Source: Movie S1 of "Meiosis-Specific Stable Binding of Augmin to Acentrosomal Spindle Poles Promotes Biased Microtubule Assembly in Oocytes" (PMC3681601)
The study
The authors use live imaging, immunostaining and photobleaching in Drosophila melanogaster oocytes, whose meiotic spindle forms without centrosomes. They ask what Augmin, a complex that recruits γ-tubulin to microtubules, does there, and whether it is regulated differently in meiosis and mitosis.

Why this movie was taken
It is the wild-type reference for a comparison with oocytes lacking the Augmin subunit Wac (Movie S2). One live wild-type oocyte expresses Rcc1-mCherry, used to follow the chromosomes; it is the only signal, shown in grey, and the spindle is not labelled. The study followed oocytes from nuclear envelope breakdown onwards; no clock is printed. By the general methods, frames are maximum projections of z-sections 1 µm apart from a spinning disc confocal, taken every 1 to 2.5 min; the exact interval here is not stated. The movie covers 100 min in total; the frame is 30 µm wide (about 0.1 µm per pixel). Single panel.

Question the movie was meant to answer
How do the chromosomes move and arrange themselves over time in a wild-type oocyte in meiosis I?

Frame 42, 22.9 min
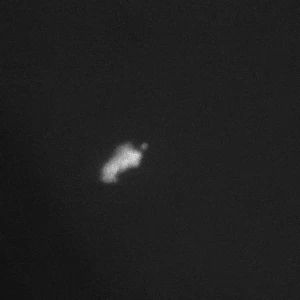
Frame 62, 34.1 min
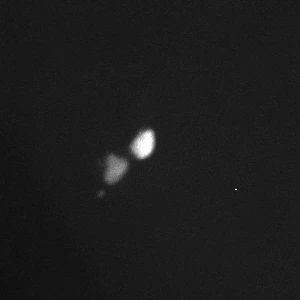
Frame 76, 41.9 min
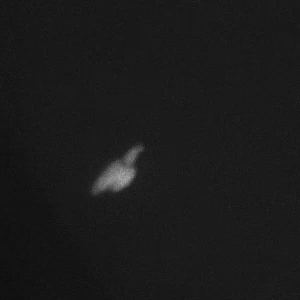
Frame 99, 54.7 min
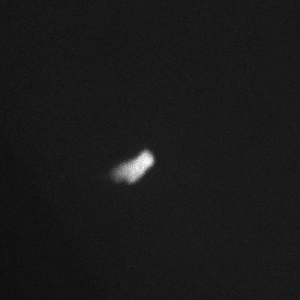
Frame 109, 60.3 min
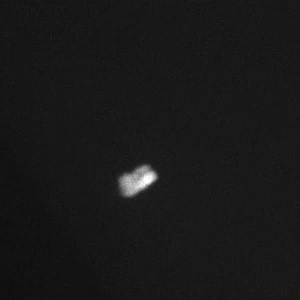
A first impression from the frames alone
Large, probably chiasmate bodies leave and rejoin, changing partners. Seen: two clearly separated unequal groups at 28.5 min, three bodies in a chain at 36.9 min, a different grouping by 39.7 to 41.9 min, and one body out on the opposite side at 48.0 min that merges by 53.6 min. Known: leaving and rejoining is described for chromosomes without crossovers. Inference: if these bodies are whole bivalents, even chromosomes with crossovers make long reversible trips, perhaps because both homologous centromeres are briefly attached to one pole and then corrected. A nonexchange X pair could account for one body, but three bodies take part.

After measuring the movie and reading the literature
Large chromosomes separate, regroup and return in oocyte
In one filmed normal fly egg cell, large chromosome bodies slide apart along one axis, change neighbours at least once and gather again between about 25 and 55 minutes, a movement the paper already shows and a 2009 study had largely described.

Drosophila oocytes begin meiosis I with their four chromosome pairs (X, 2, 3 and the tiny 4th) in one ball. The first reader saw large bodies leave and rejoin at about 25-54 min and proposed that pairs with crossovers make reversible trips.

What cannot be tested comes first. Nothing labels single chromosomes, centromeres, crossovers or the spindle, so whether these pairs had crossovers, how they were attached and whether Aurora B acted are all open.

The observation holds, in one oocyte. Of 27 distinct images in the window, five show large bodies not touching and one shows three large bodies clearly; nine show one mass apart from specks. Material grouped with the upper body at 38.5 min is with the lower one at 40.8 min, so neighbours changed at least once. The mass lengthens from 4-5 um to about 8 um and shortens again to about 4 um. Saturation is negligible, but brightness depends on depth.

Three bodies do not exclude a nonexchange X, because X, autosomes, X also makes three. Sizes help: at 36.3 min the outer two hold 44-54% of the signal, which simulated single Xs never reached in 80 runs, even with uneven brightness. At least one autosome pair probably separated from the other. This rests mainly on one image. The apparent three-way split at 38.5 min is not resolved, two-body images could be an X pair, and the mutant movie is a weak ruler: only three of 15 images gave three bodies. Movie S2 is a mutant, so no wild-type replicate was available.

The source paper says that wild-type chromosomes move individually within 8 um for about 30 min before congressing, prints this oocyte and plots similar spreading in about three of six wild types. It does not discuss identity or regrouping in the passages read; Figs S1 and S2 were not available.

Hughes et al. (2009) had already filmed the specific event: autosomes with crossovers slipping in 11 of 16 FM7/X oocytes with both Xs on one side, fully separated in ten, and slippage in 9 of 53 X/X oocytes, with X movement first in all four where chromosomes were identified. Radford et al. (2015) showed that lateral kinetochore attachment suffices for prometaphase movement.

What is left is a fuller time course in one X/X oocyte. Whether slippage needs a nonexchange X stays open: three of six spreading oocytes is unusual at a 10% nonexchange rate (1.6%) but not clearly so at the published 17% slippage rate (6.6%; my calculations).

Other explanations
1. A nonexchange X pair triggers the slippage (about 40%; compatible with the best reading). For: Hughes et al. saw autosome slippage in 11/16 FM7/X oocytes with both Xs on one side, and 9/53 X/X oocytes; in all 4 of the 9 with identities known, X moved first. Against: about 3/6 wild types spread in Fig 1B, while nonexchange X is given as 5-10%; chance of 3 or more of 6 is about 1.6% at 10%, but about 6.6% at the published 9/53 slippage rate (my calculations). So this evidence is weak.
2. Only X chromosomes leave an intact autosome mass (about 20%). For: X/autosomes/X gives three bodies, so the first reader's argument from body number fails; 18-23% bodies at frames 74 and 87, and perhaps the two-body images, suit X. Against: frame 66 fractions.
3. Focus or projection artefact (under 5%). For: twofold signal variation. Against: five images with no contact, stable thresholds.
4. Rotation of one elongated mass (under 5%). Against: near-empty gaps.
5. Both homologous centromeres briefly on one pole, then corrected (about 15%): no test possible here; lateral movement before end-on attachment is an equal or better account.

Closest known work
Nearest, opened: PMC2615114 (Hughes 2009; passages). Live prometaphase I in Drosophila: achiasmate Xs leave, cross and rejoin; chiasmate autosomes slip in 11/16 FM7/X oocytes, fully separated in 10 of 11; slippage in 9/53 X/X oocytes. It cites Skold et al. as inferring frequent outward movement in X/X and Matthies et al. as seeing little. Same: large chromosome pairs separate along the spindle in prometaphase. Differs: mostly FM7/X, identities partly known, attributed to X movement. Left as new: only a fuller time course with return and one regrouping in one X/X oocyte, without identities.
PMC3681601 (source; passages opened): same oocyte and movement.
PMC4608789 (Radford 2015; passages opened): fixed wild type, 45/171 prometaphase shapes and 5/171 split; lateral attachments suffice for movement; live kinetochores with ROD change sides. Does not follow whole pairs.
PMC6719438 (Costa and Ohkura 2019; passages opened): long prometaphase from late stable attachment; no chromosome trips in passages read.
PMC4687879 (Gluszek 2015): not available.

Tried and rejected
Duplicated frames as the source of change: rejected. Saturation: negligible. Single Xs inflated by projection: a rough estimate suggested it, simulation did not. Connected components alone missed touching bodies. Frame 70 as a three-body split: rejected, saddle 0.97. Movie S2 as a size ruler: only 3 of 15 images gave three bodies, so weak. Continuous identity tracking: not possible; bodies merge between images about 1.1 min apart, so the bodies at frames 74 and 87 cannot be matched.

